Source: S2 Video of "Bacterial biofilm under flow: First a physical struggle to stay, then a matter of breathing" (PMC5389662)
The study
The authors grow Escherichia coli biofilms in five millifluidic channels (PDMS on a glass coverslip) of equal width (1 mm) and length (30 mm) but different heights (250 µm to 1 mm), all fed at 1 ml/h, so that the shear stress at the bottom differs between channels and across each one. They ask how flow affects attachment, growth and gene expression.

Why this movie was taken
It is one of five matching movies, one per channel height; this is the 750 µm channel. The strain is TG1-F', a K12 MG1655 derivative carrying the F'tet conjugation plasmid, in M63B1 minimal medium with glucose at 37°C. Exponentially growing cells were injected and left to settle for 1 h 30 before flow and imaging started. Single bright-field view, 20x objective, no fluorescent marker; light attenuation is used as a measure of local biomass. The right edge of the picture is the right edge of the channel; the field is about 330 x 440 µm. One frame every 5 min for about 20 h.

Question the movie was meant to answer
How, where and when do bacteria colonise the channel bottom under the flow in this channel?

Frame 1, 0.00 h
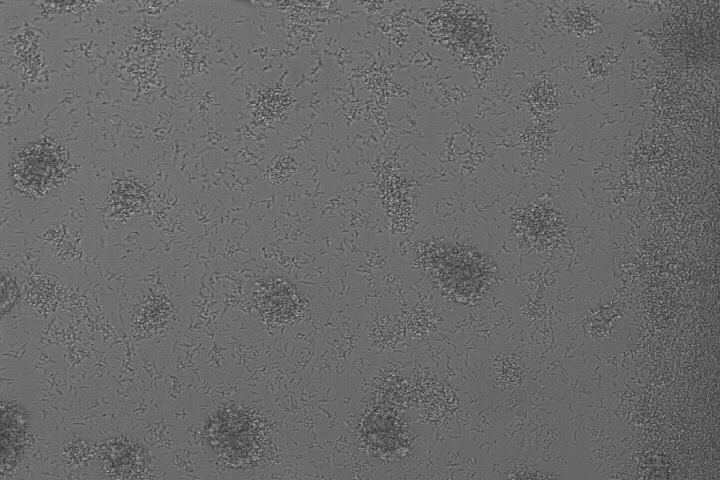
This is a young *E. coli* biofilm at the moment flow starts. The cells attach to the glass, divide, and hold together through surface adhesins and a secreted matrix. In this strain the F plasmid also encodes conjugative pili, which in other work strongly promote cell-cell adhesion and biofilm formation (PMC5371073). Flow brings glucose and oxygen but also drags on the cells. That drag is weak in this tall channel, probably a few millipascals at the bottom, and falls toward the corner with the side wall. The experiment asks where attachment and growth win over removal.

At present the bottom is seeded but not covered. Single rods and short chains lie in all orientations, with bare glass between them, so no flow alignment is evident. Among them sit rounded clusters of tens to hundreds of cells, the largest dark enough to be several layers thick. The one or two divisions probably possible in 90 minutes of minimal medium could not build these from single cells, so they probably settled as ready-made aggregates or gathered by adhesion. Cells are densest in a nearly continuous band beside the side wall. Loading and settling probably made this band, but flow just before the first frame may have helped: in the matching 250 µm channel, where drag is much stronger, the first frame already shows almost no cells away from the wall.

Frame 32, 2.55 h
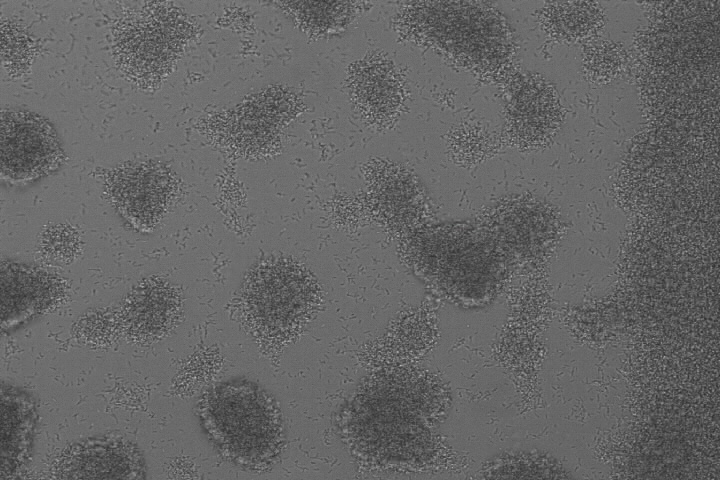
The colonies are growing by division while also gathering in neighbouring cells, so the bottom is becoming patchier. Loose rods first collect into open networks, which tighten into new clumps, and existing aggregates join. Near the centre, the largest connects to two neighbours, the second only in the last half hour, though their lobes stay recognisable. Some clusters also shift by up to about 15 µm, by differing amounts, so they are not firmly fixed to the glass. Meanwhile the glass between clumps empties, losing roughly half its single cells, although these should be dividing. Some evidently joined clumps; others may have been washed off or swum away. Retracting F pili could draw cells together, but the movie cannot identify the adhesin.

Two well-isolated colonies gain about two- and two-and-a-half-fold in footprint. Division alone could explain that in this medium, where cells probably double about hourly, so the evidence for gathering is the visible joining of clumps, not the colonies' size. The larger colonies darken and gain bright, refracting rims, suggesting steeper, multilayered mounds. The gathering supports the idea that the first clusters formed by adhesion.

The side-wall band darkens into a nearly continuous layer and absorbs adjacent clumps, so it is real biomass, not only shading. Colonies show no consistent flow-aligned tails, so adhesion seems to dominate over drag here.

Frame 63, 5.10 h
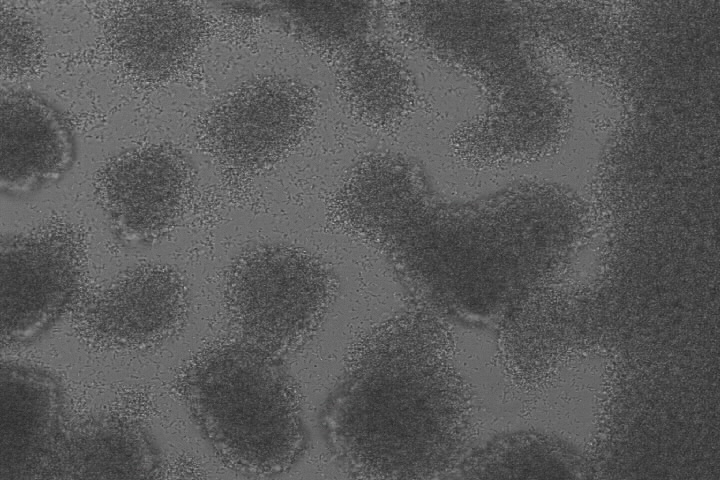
The biofilm is shifting from gathering loose cells to thickening and joining its colonies. The smaller satellites are absorbed early, mostly within the first hour. One two-lobed colony then rounds up with little gain in footprint, as expected if cohesion among its cells favours compaction over spreading. Most colonies darken more than they widen: an isolated mound gains roughly half in area, while two or so doublings would be plausible for cells in this medium. Much of the new biomass therefore probably goes into height, though some cells may be shed.

Fusion also links colonies to the side-wall layer. A central clump bridges to it by about 3.8 h, and the layer's edge advances some 15–20 µm, through both growth and mergers.

The glass between colonies is emptiest at about 3 h. Single cells then become more numerous steadily from about 3.5 h, and by the last hour new loose networks form, so the earlier emptying was temporary. They may be shed daughters, newly deposited cells or local divisions. Downstream tails remain absent, consistent with weak drag.

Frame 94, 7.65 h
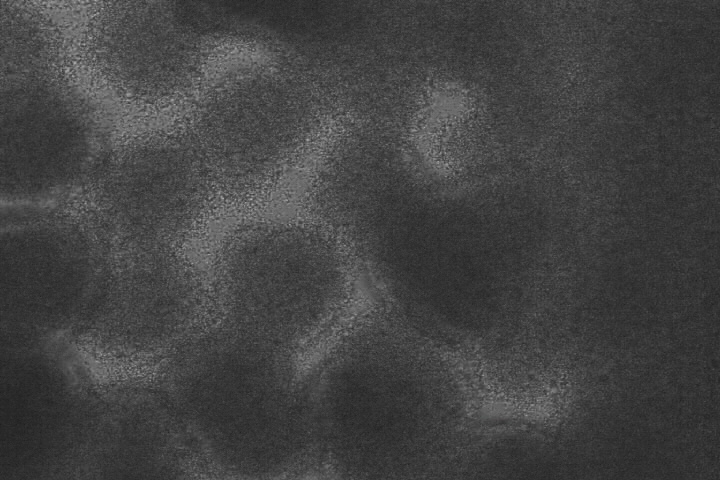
The biofilm is closing from separate mounds into a nearly continuous layer, mainly by growing together in place. Colony centres hardly move, unlike in the earlier gathering phase, while their margins broaden and meet. The wall layer joins the central mass along most of its length by about 6.8 h, and a hook-shaped colony merges into it, leaving an enclosed pocket. Farther from the wall, three neighbouring colonies touch at about 6 to 6.4 h, and cells then fill the space between them.

Loose cells also accumulate in the remaining gaps, most clearly after 6.8 h. They are probably dividing there, with shed or newly deposited cells adding to them; the weak drag evidently does not clear them. The last gaps run in several directions, so flow has not carved aligned channels.

Colonies and gaps both darken, indicating more biomass in the light path. Bright rims and single-cell detail fade, probably because cells above the focal plane scatter light, so real edges are now less certain.

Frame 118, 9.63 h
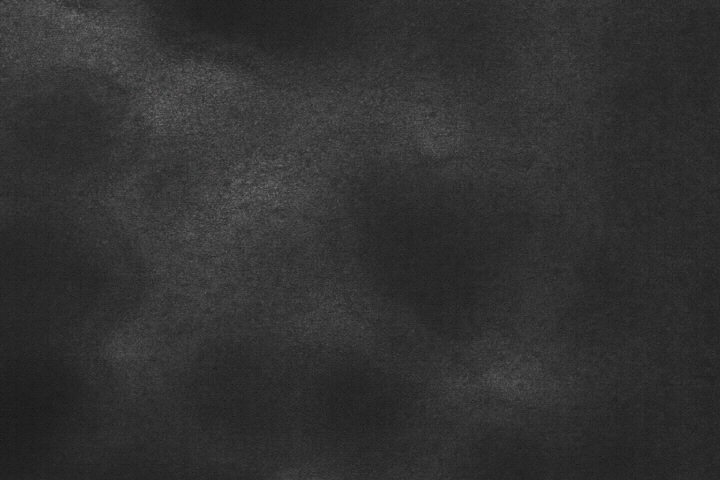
The biofilm is now closing into a continuous carpet, with the cells in the former gaps catching up with the colonies around them. The narrow seams fill first, mostly by 8.6 h. The broader gaps shrink from their edges while cells crowd in their interiors, and by about 9.3 h little open glass is recognisable. The enclosed pocket near the wall layer fills too, probably by division of cells already inside, with medium reaching it from above.

The gaps darken more than the colony centres, so biomass is partly evening out. Crowded mounds may be growing more slowly as glucose or oxygen runs short inside them, although darkening is also harder to read where little light remains. The thinner colonies blend into the carpet, while the thick ones persist as dark masses. A mass at the upper border becomes the darkest of all: its edge advances some 40 µm sideways and about 15 µm into the field, over ground that was partly open glass at 5 h. An upper-left mass spreads some 20 µm as well. They may be growing, slumping or overhanging, so the early pattern is being both inherited and overwritten.

No patch clears abruptly, so there is no sign of large-scale detachment. Single-cell texture is now nearly lost through the thickening layer.

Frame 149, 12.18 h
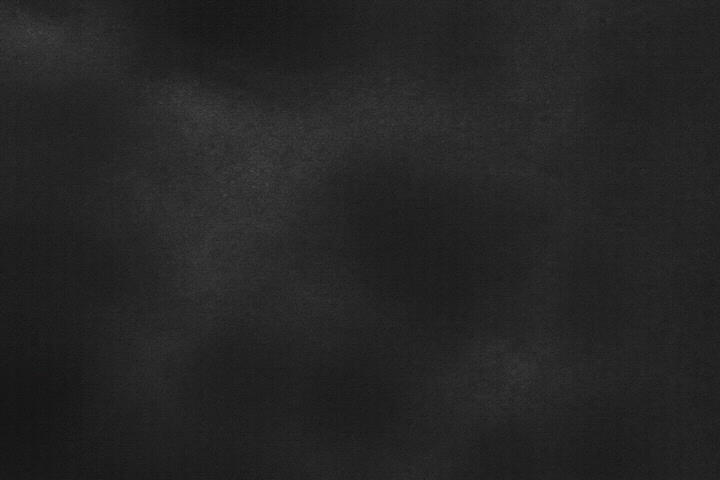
The biofilm is now mainly thickening over a carpet that already covers the bottom, and its tallest masses are spreading over the thinner biofilm between them. The thin region between the upper, left and central masses shrinks from opposing sides: the upper mass advances some 10–20 µm, the central one mostly 5–10 µm, and the left-hand masses blend together. Because these fronts converge rather than shift in one direction, growth pushing cells outward, perhaps with slumping, explains them better than drag. Scatter from cells above the focal plane could exaggerate the broadening.

Biomass accumulates gradually, with no clearing that would reveal detachment. The thin areas still dim somewhat more than the thick ones, probably because nutrients reach their cells easily, while cells deep in the mounds may be starved of oxygen or glucose. The thickness pattern of 9.6 h is largely kept, but only a weak trace of the mounds of 5 h remains in it. The wall layer loses about 18% of its light, against about a quarter across the field. It is no longer darker than the rest of the biofilm, so it is still gaining biomass, but its early lead is gone.

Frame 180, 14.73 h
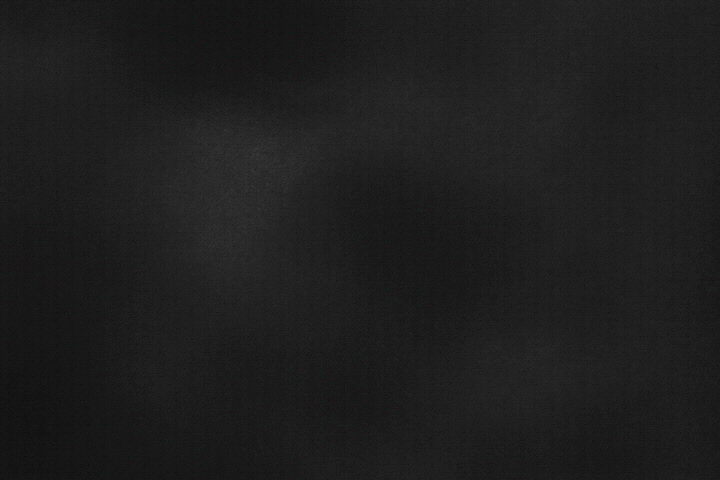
The biofilm is still gaining biomass, and its remaining thin areas are disappearing between the thick masses. The one near the upper-left corner loses about 40% of its light and becomes almost as dark as its surroundings. The one between the lower masses and the wall layer fades but stays slightly thinner than its neighbours. The thin region left of the central mass stands out most. The upper mass and left-hand biofilm encroach on it by roughly 10–20 µm, and the central mass by somewhat less.

The masses hold their positions while their margins broaden, so local growth, perhaps with slumping, still explains this better than flow dragging the biofilm along. Thickening is gradual, with no clearing that would reveal large-scale detachment, though continuous shedding of single cells would be invisible here.

The upper mass advances about as fast as before, but light across the field is lost more slowly, at roughly 8% per hour instead of 12%. This could reflect nutrient limitation, although scattered light also flattens the signal in such thick biofilm. Because light crosses the whole channel, cells on its roof could also contribute to the general darkening, so not all of it can be assigned to the bottom biofilm.

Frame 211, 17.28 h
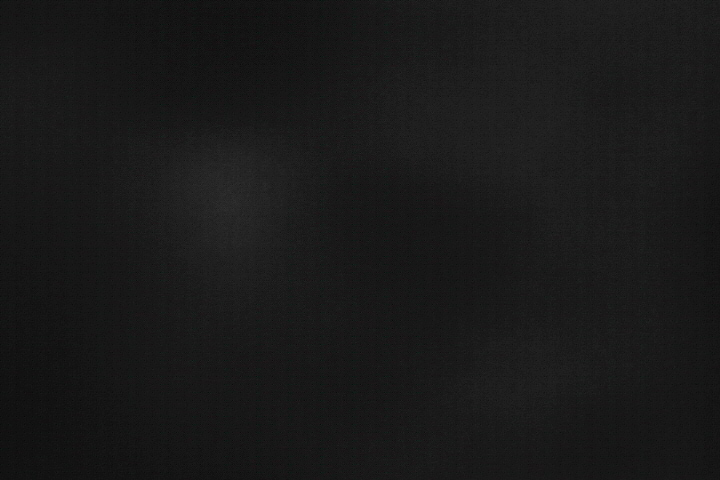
The biofilm continues to gain biomass, and its thinnest remaining region, left of the central mass, is closing into a small rounded spot. The upper mass encroaches by roughly 15–20 µm and the central mass by about 10 µm, while the lower end of the gap fades into thicker biofilm. The spot's middle loses only about a tenth of its light, less than the field as a whole, so it closes mainly from its margins. The fronts converge instead of stretching it along one direction, so growth still explains the closure better than drag.

The central mass also blends with the biofilm below it, and a faint thinner area persists between the lower masses and the wall layer. The strip against the side wall begins to darken faster than the biofilm just beside it. Cells there, or climbing the wall itself, are probably still growing well, although light bent or blocked at the wall could add to this.

Darkening is gradual, with no clearing that would suggest large-scale detachment. The darkest masses still lose about an eighth of their light, so no plateau has been reached. Their slowing could mean that deep cells are nutrient- or oxygen-limited, but scattered light makes their growth rate unreliable.

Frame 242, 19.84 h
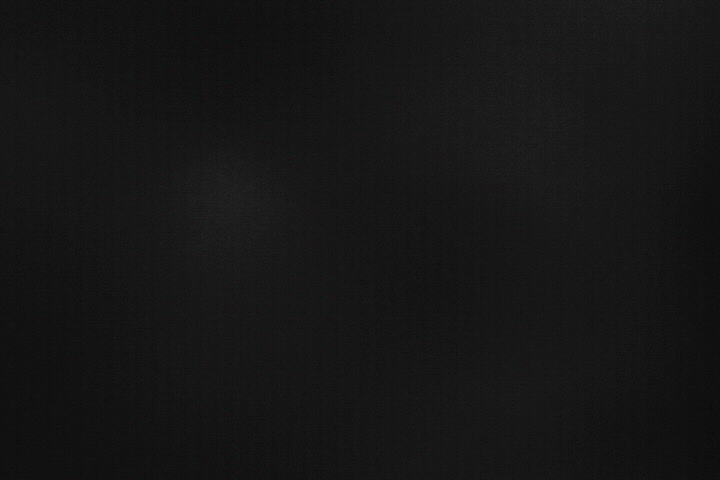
The biofilm is still adding biomass, fastest in its last thin spot and along the side wall, so growth has not visibly stopped after nearly 20 h. The rounded spot left of the central mass loses nearly a quarter of its light and shrinks in place, from both sides and from above by some 6–8 µm each, to roughly 60 µm across. The strip about 40 µm wide beside the wall loses about a fifth and becomes darker than the biofilm next to it, especially along its lower half. Cells near or on the wall are therefore probably still dividing, although optical shading by the wall and biomass elsewhere in the light path could contribute. The thick masses dim by only about a tenth, which could mean starved deep cells or scattered light masking their growth.

The thin area between the lower masses and the wall layer nearly fades into its surroundings, and the upper part of the field, between the upper and central masses, also darkens. No patch clears or drifts, so large-scale detachment remains unsupported. Across the movie, colonisation began with clusters and a wall band, which merged by about 9 h and then thickened; weak drag left no recognisable flow-aligned pattern.

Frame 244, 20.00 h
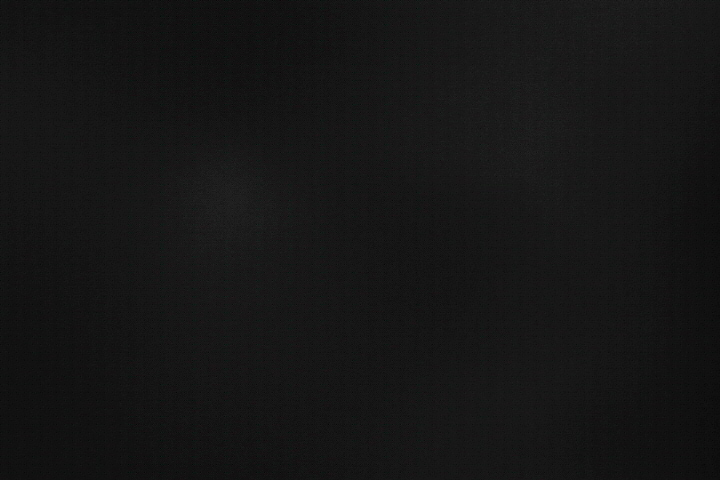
The biofilm barely changes over these last ten minutes, but it has not stopped. The rounded thin spot left of the central mass keeps its place and size, yet it and the side-wall strip each lose about 2% of their light and the field as a whole just under 1%, close to the pace of the preceding hour. The thick masses show no measurable change. Such a small step is expected even if cells are dividing: ten minutes is only a small fraction of the hour or so that *E. coli* probably needs to double in this medium, and cells deep in the biofilm probably take longer or have stopped. The near-stillness therefore is not a growth plateau for the biofilm as a whole.

No large piece breaks away, since even a partial loss of this thick layer should let light through. The movie thus ends with an intact biofilm that is still gaining biomass at its thin spot and beside the wall.

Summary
*E. coli* builds this biofilm by attaching to glass, adhering to one another and dividing, while the flow supplies glucose and oxygen. At 0 h, scattered single cells, multicellular clusters and a dense side-wall band already occupy the bottom. Over the first 2.5 h, clusters gather loose cells and fuse, and the glass around them empties until about 3 h. By about 5 h they are thick, cohesive mounds, some joined to the wall layer, while single cells have returned between them. From 5 to 9.5 h, mounds broaden in place and gap cells multiply or accumulate, closing the carpet. From then to 20 h, biomass keeps increasing in the light path; thick masses spread over thinner areas until one rounded thin spot stands out. In the last hours that spot and a strip along the side wall gain fastest. No large detachment or flow-aligned pattern appears. F pili and other adhesins probably provide the cohesion, and nutrient limitation probably slows the deep cells, but the movie identifies neither.

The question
Cells colonise the bottom first as a side-wall band and scattered clusters, both present in the first frame (0 h). They gather and thicken into mounds (2.5–5 h), merge into a near-continuous carpet by about 9.5 h, then keep thickening (12–20 h). The movie answers where and when clearly for early colonisation; the 0 and 5.10 h frames show this best. It answers how only partly: gathering, fusion and local growth are visible, but division, deposition and shedding cannot be separated. Late frames cannot measure thick regions reliably or assign all biomass to the bottom. Drag did not visibly dominate here. The matching movies support a role for shear: the 1 mm and 500 µm channels also fill from scattered clusters, whereas in the 350 and 250 µm channels the bottom away from the wall stays nearly bare and a biofilm front advances from the wall. One movie per height shows the trend but cannot prove its cause.

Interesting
1. Clusters gather cells while nearby glass empties, until about 3 h. This could reflect pilus retraction, adhesive capture or motility. I am confident of the gathering, unsure of its cause. Compare F-free, pilus-defective and non-motile strains, tracking sparsely labelled cells at shorter intervals.

2. Early patchiness is largely erased. The last thin spot lies over glass that was open at 5.10 h, but by 20 h former gaps as a whole are about as dark as former colonies, and the early map scarcely predicts the late one. The pattern present at 12 h does persist. Gaps may catch up because their cells are better fed, while masses spread over them. I am fairly confident for this field, though scatter blurs late thickness. Seed dispersed versus pre-aggregated cells and map thickness by confocal imaging.

3. The side-wall band exists at 0 h and its strip is among the fastest to darken at the end. Loading currents, settling or swimming along surfaces could concentrate cells there, but flow just before the first frame may also have shaped it, since the 250 µm channel is already almost bare away from the wall at 0 h. Shelter from drag could help the band later. I am confident of the band, unsure of its origin or of how much late darkening is optical. Image injection, settling and flow onset, use non-motile cells, and view the wall from the side.

